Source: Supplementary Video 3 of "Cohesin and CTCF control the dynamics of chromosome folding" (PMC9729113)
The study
The authors track chromosomal sites in living mouse embryonic stem cells and test what cohesin (subunit RAD21) and binding sites for the protein CTCF do to their motion and contacts.

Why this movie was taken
It compares two arrays inserted 150 kb apart on chromosome 15. LacO is bound by LacI-eGFP (green), TetO by TetR-tdTomato (magenta); overlap looks white. Columns: left, RAD21 present, arrays flanked by convergent 3xCTCF sites; middle, RAD21 present, 3xCTCF sites removed; right, 3xCTCF sites present, RAD21 degraded with 500 nM dTAG-13 (added 2 h before imaging). Rows: composite, LacO, TetO. Deconvolved maximum projections of 21 planes (6 µm), every 30 s; stated duration 1 h. Scale bars 2 µm. The printed clock reads 00:00 min in both the first and last usable frames, although the views differ; whether it restarts with other cells or does not advance is unsure.

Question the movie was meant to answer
Does the distance between the two spots, and how it varies over time, differ between the three conditions?

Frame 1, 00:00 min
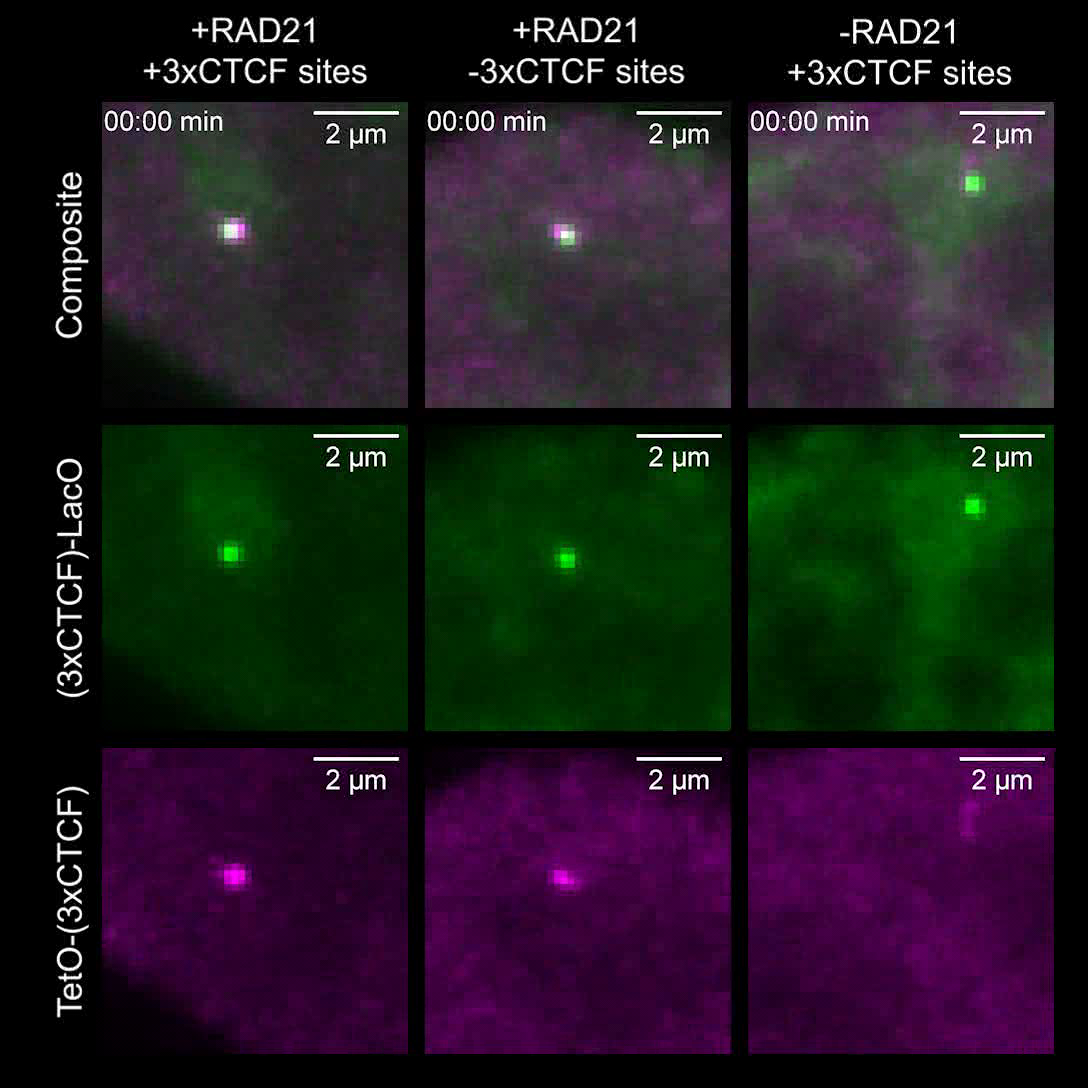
Each nucleus carries two operator arrays 150 kb apart on one chromatin fibre, LacO bound by LacI-eGFP and TetO bound by TetR-tdTomato, so the spot separation reports how the intervening chromatin is folded. From other work, cohesin, whose ring RAD21 closes, is thought to extrude chromatin loops, and CTCF bound at convergent sites stalls it, holding the loop's anchors together until cohesin releases. Without such anchors, extrusion can still compact the fibre, but contacts should be briefer; without RAD21, polymer motion alone should bring the arrays together. The three cells therefore separate the role of cohesin from that of its barriers.

At this moment the arrays nearly coincide in the cell with both cohesin and CTCF sites, with centres within about 0.1 µm. They are also close where the sites are missing, offset by roughly 0.15 µm. In the RAD21-depleted cell, LacO is compact while TetO is faint and drawn out over more than half a micrometre, overlapping and extending beyond LacO. That could reflect an extended or moving locus, but the weak signal makes its position uncertain. Proximity here does not prove a loop: projection hides axial distance, and one instant cannot distinguish a held contact from a chance encounter.

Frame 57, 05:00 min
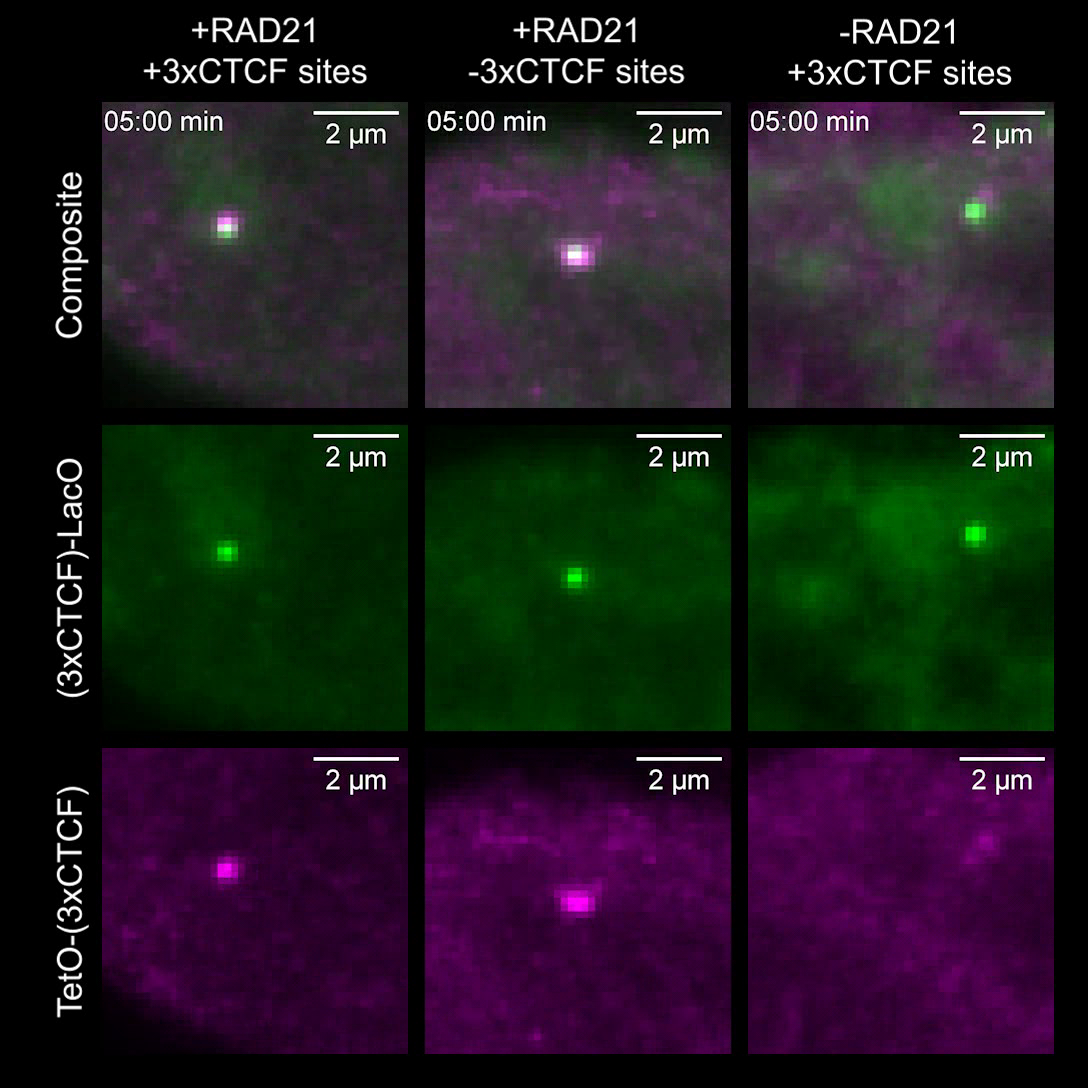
Over these five minutes, the two arrays stay together in both cohesin-containing cells, while their separation fluctuates more in the RAD21-depleted cell. With CTCF sites present, LacO and TetO remain within about 0.1–0.15 µm, compatible with a stalled loop holding its anchors, though a compact fibre would look the same. Without the sites, the pair also stays close while the locus shifts by almost half a micrometre. The nuclear edge shifts the same way, so much of this is probably whole-nucleus movement; TetO briefly stretches, then compacts again, so the spots are not rigidly joined. Cohesin extruding without these barriers could compact the segment, so at this stage the two cells are hard to tell apart.

Without RAD21, the arrays nearly coincide at 1–2 min, part at 3 min, meet again at 4 min and end roughly 0.4 µm apart. Thermal motion of an unextruded polymer could produce such short encounters, but TetO's faint signal makes these distances approximate.

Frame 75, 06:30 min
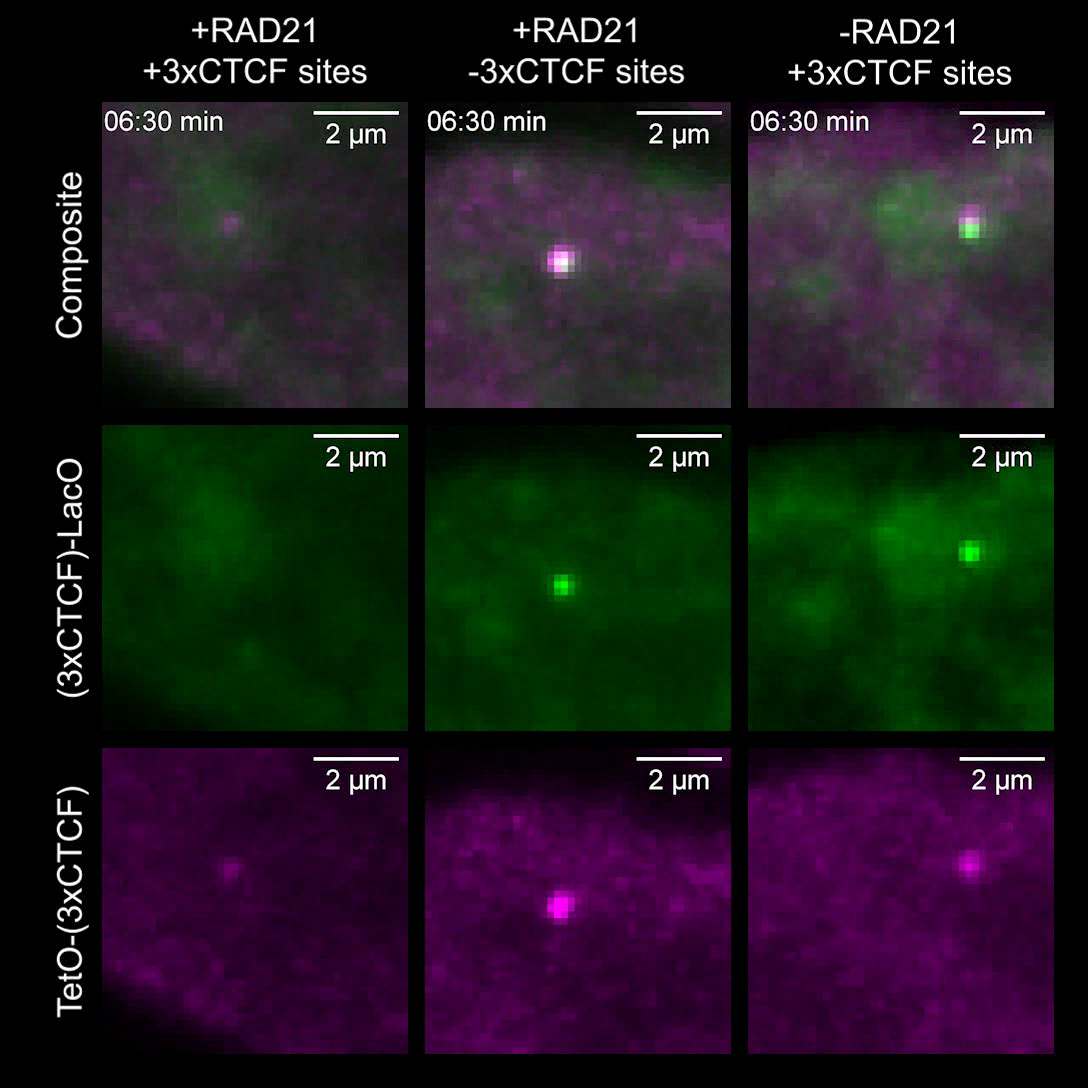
The array pair in the RAD21-depleted cell keeps changing its separation. The arrays nearly coincide at 5:30, TetO is drawn out across LacO at 6:00, and the centres are roughly 0.25 µm apart at 6:30. TetO is now brighter and compact, making this gap more reliable than earlier ones. LacO jumps about 0.4 µm in the last 30 s, but the nuclear edge moves the same way, so only the change in separation speaks to the fibre. Such quick approaches and partings fit thermal motion without extrusion.

Without CTCF sites but with cohesin, TetO compacts and the arrays nearly coincide while the locus shifts about 0.3 µm. Closeness over these minutes therefore does not require the engineered anchors, though this could be one transient compact state.

In the cell with both, the arrays coincide until 6:00. LacO then vanishes and TetO dims in place, probably because the locus leaves focus, so its separation cannot be judged and loop opening cannot be inferred.

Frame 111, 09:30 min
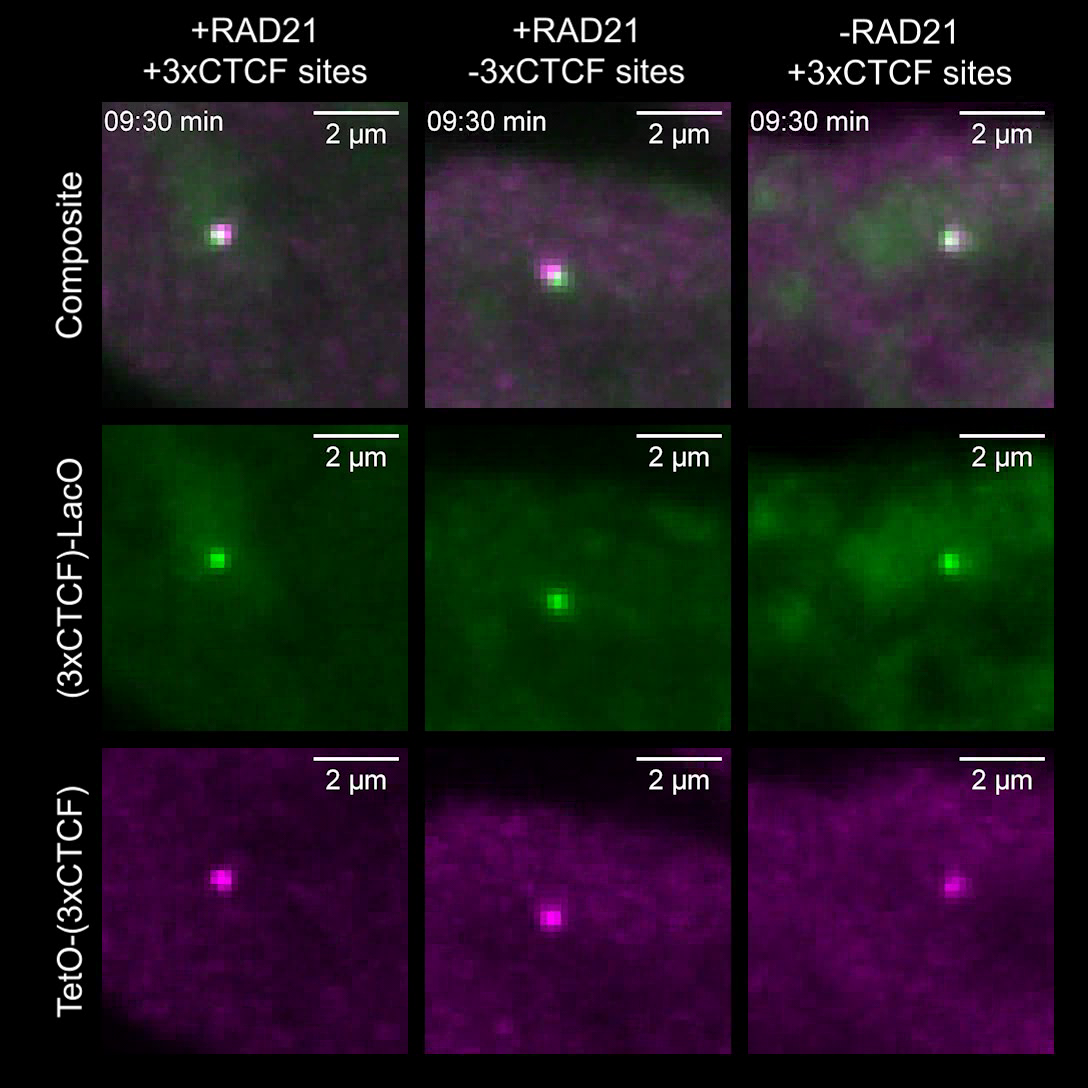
The cohesin-containing cell without CTCF sites now lets its arrays part slightly. TetO broadens at 7:00 and then stays on the same side of LacO, so the near-coincidence at 6:30 opens to about 0.2 µm by 9:30. A consistent direction over several frames suggests a modest relaxation of the fibre rather than frame-to-frame jitter. Cohesin moving on or unloading, with no engineered barrier to hold the contact, could do this, but so could thermal motion or rotation of the pair.

With CTCF sites, both arrays reappear together at 7:00, supporting the loss-of-focus reading, and stay within about 0.1 µm. They drift together with the nuclear edge, as expected of a held loop, though cohesin itself is unseen.

Without RAD21, the arrays meet, separate by up to roughly 0.2 µm while TetO is faint and elongated, then nearly coincide again at 9:30. Depletion therefore does not prevent proximity; at this instant this pair is closer than the one lacking CTCF sites, so persistence is more telling than a single distance.

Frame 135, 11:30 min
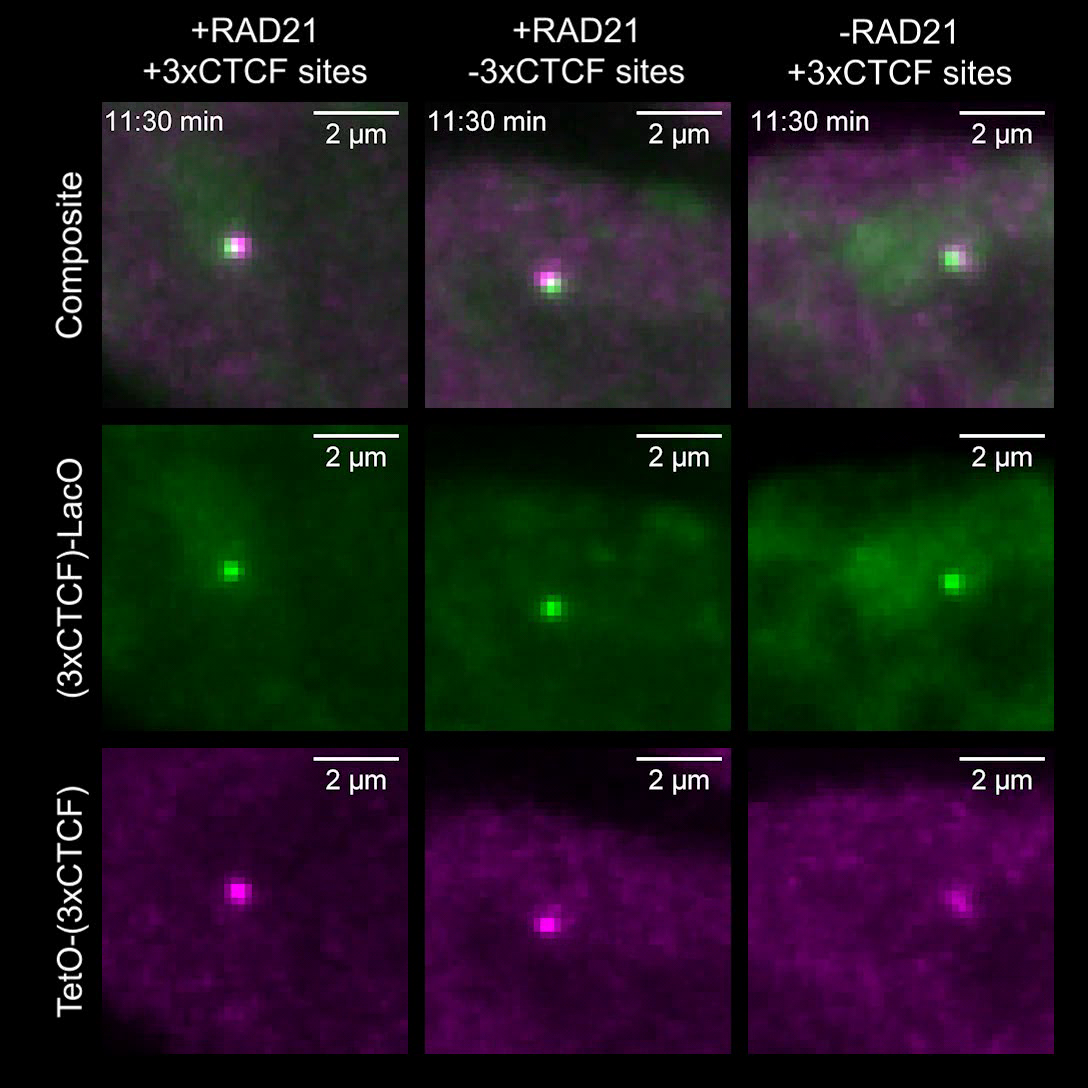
The RAD21-depleted fibre again opens and partly closes within two minutes, as expected if thermal motion sets its conformation without extrusion. Its arrays are nearly coincident at 10:00, sit roughly 0.3 µm apart at 10:30 and 11:00 with the direction between them turning, then return to under 0.2 µm at 11:30, where TetO is faint and elongated.

With cohesin but no CTCF sites, the TetO array itself changes shape. It elongates at 10:30, appears as two weak lobes on either side of LacO at 11:00, then becomes compact again about 0.2 µm away. The chromatin carrying TetO may stretch transiently or move during the z-stack; briefly separated sister copies are another possibility. The earlier small gap therefore does not grow into lasting opening.

With both cohesin and CTCF sites, the arrays travel about 0.4 µm together yet stay within 0.1–0.2 µm. This steadier proximity fits a cohesin-held loop, but the end-point gap overlaps those of the other two cells.

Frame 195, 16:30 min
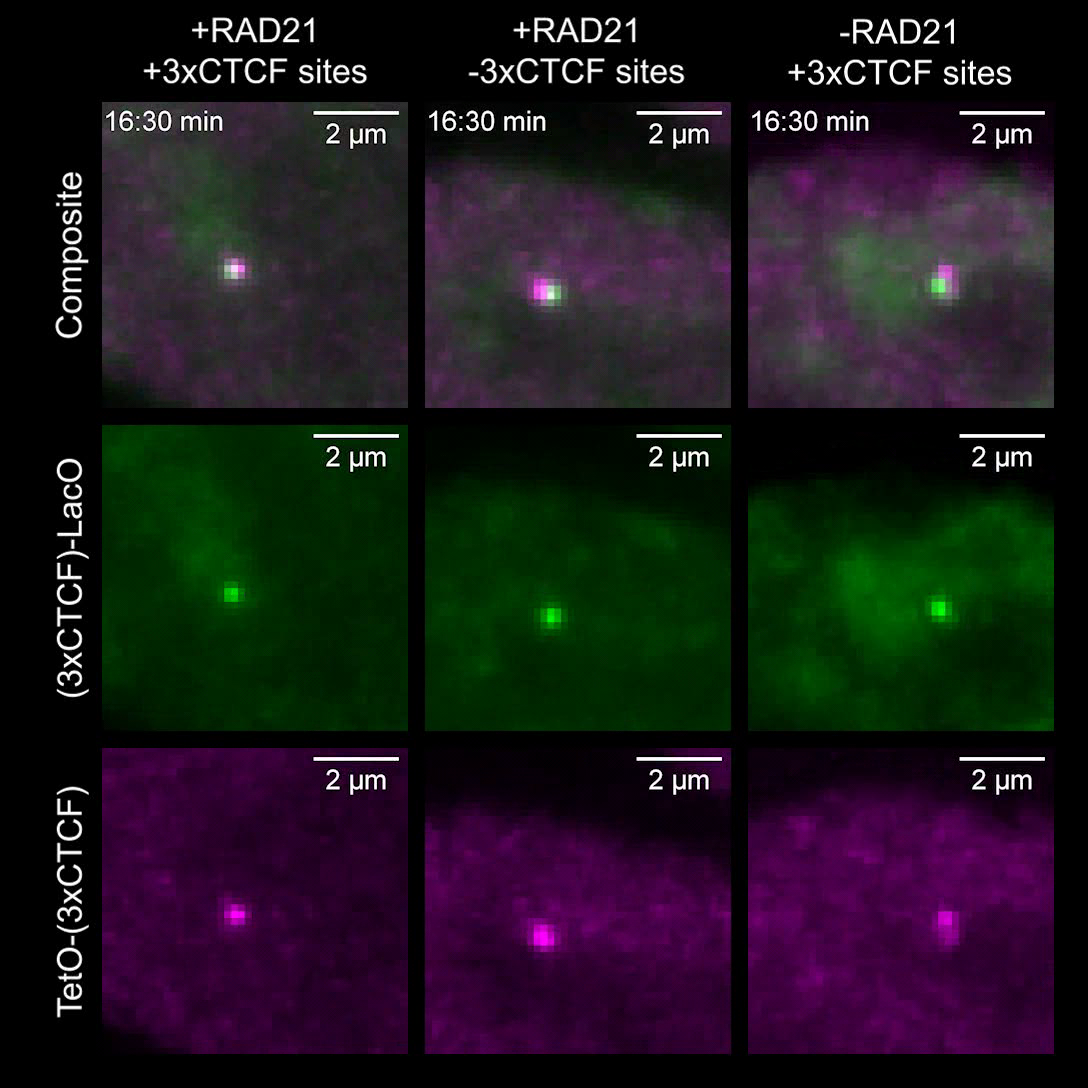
The array pair in the RAD21-depleted cell keeps passing through close and open configurations, so its conformation appears free to change with no lasting hold. After 11:30 the fibre opens to about 0.4–0.5 µm from 12:30 to 13:30, and TetO is compact and bright at 13:30, so this is a secure opening and the widest so far. It then closes until the arrays nearly coincide at 15:30, with TetO again bright, and reopens to nearly 0.3 µm within a minute. Thermal motion of the unextruded chromatin is the likely driver.

With cohesin but no CTCF sites, the gap stays near 0.15–0.25 µm and TetO remains on the same side of LacO throughout. The two ends therefore keep a modest, fairly steady offset and neither meet nor part widely. Extrusion without engineered barriers could keep the segment compact, but so could a slowly relaxing polymer.

With both, the arrays stay within 0.1–0.2 µm while shifting together by about half a micrometre. That small range supports a held loop, yet differs little from the cell without sites: so far the clearest contrast is with RAD21 loss.

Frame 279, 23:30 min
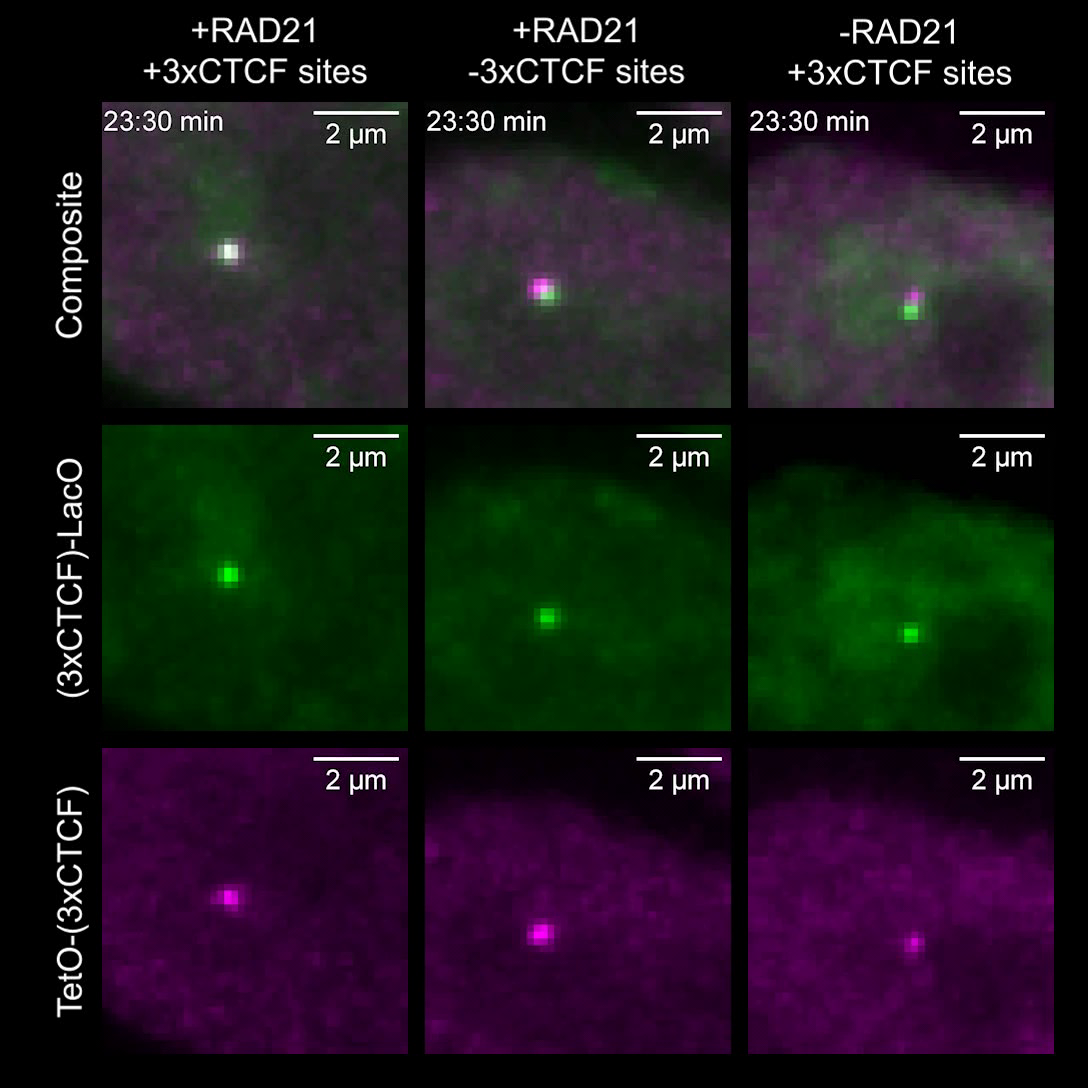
The RAD21-depleted fibre now stays open for minutes rather than fluttering around contact, and it reaches its widest extension yet. TetO lies about 0.4–0.6 µm from LacO from 17:30 to 19:30, eases to 0.3–0.4 µm at 20:00–21:00, then at 21:30 stands nearly 0.9 µm away as a compact spot. LacO makes most of that jump while TetO and the surrounding nucleus hardly move, so the ends really separate. The gap is about 0.5 µm again at 22:00 and 0.3 µm by 23:30, TetO keeping to roughly the same side. Without cohesin, nothing visibly reels the arrays together; an unextruded polymer relaxing slowly through crowded chromatin would explain this.

With cohesin but no CTCF sites, the pair opens to about 0.4 µm at 18:00–18:30, closes to 0.2 µm by 19:30, then holds near 0.1–0.3 µm. Ongoing extrusion could limit such excursions, as could chance.

With both, one sample at 17:00 shows the arrays about 0.3 µm apart, and 30 s later they are close again. Otherwise they remain within about 0.2 µm and coincide at 23:30. The two cohesin-containing cells now begin to differ: anchored sites show the narrower range, consistent with a stalled loop that may loosen briefly, though one cell cannot establish that.

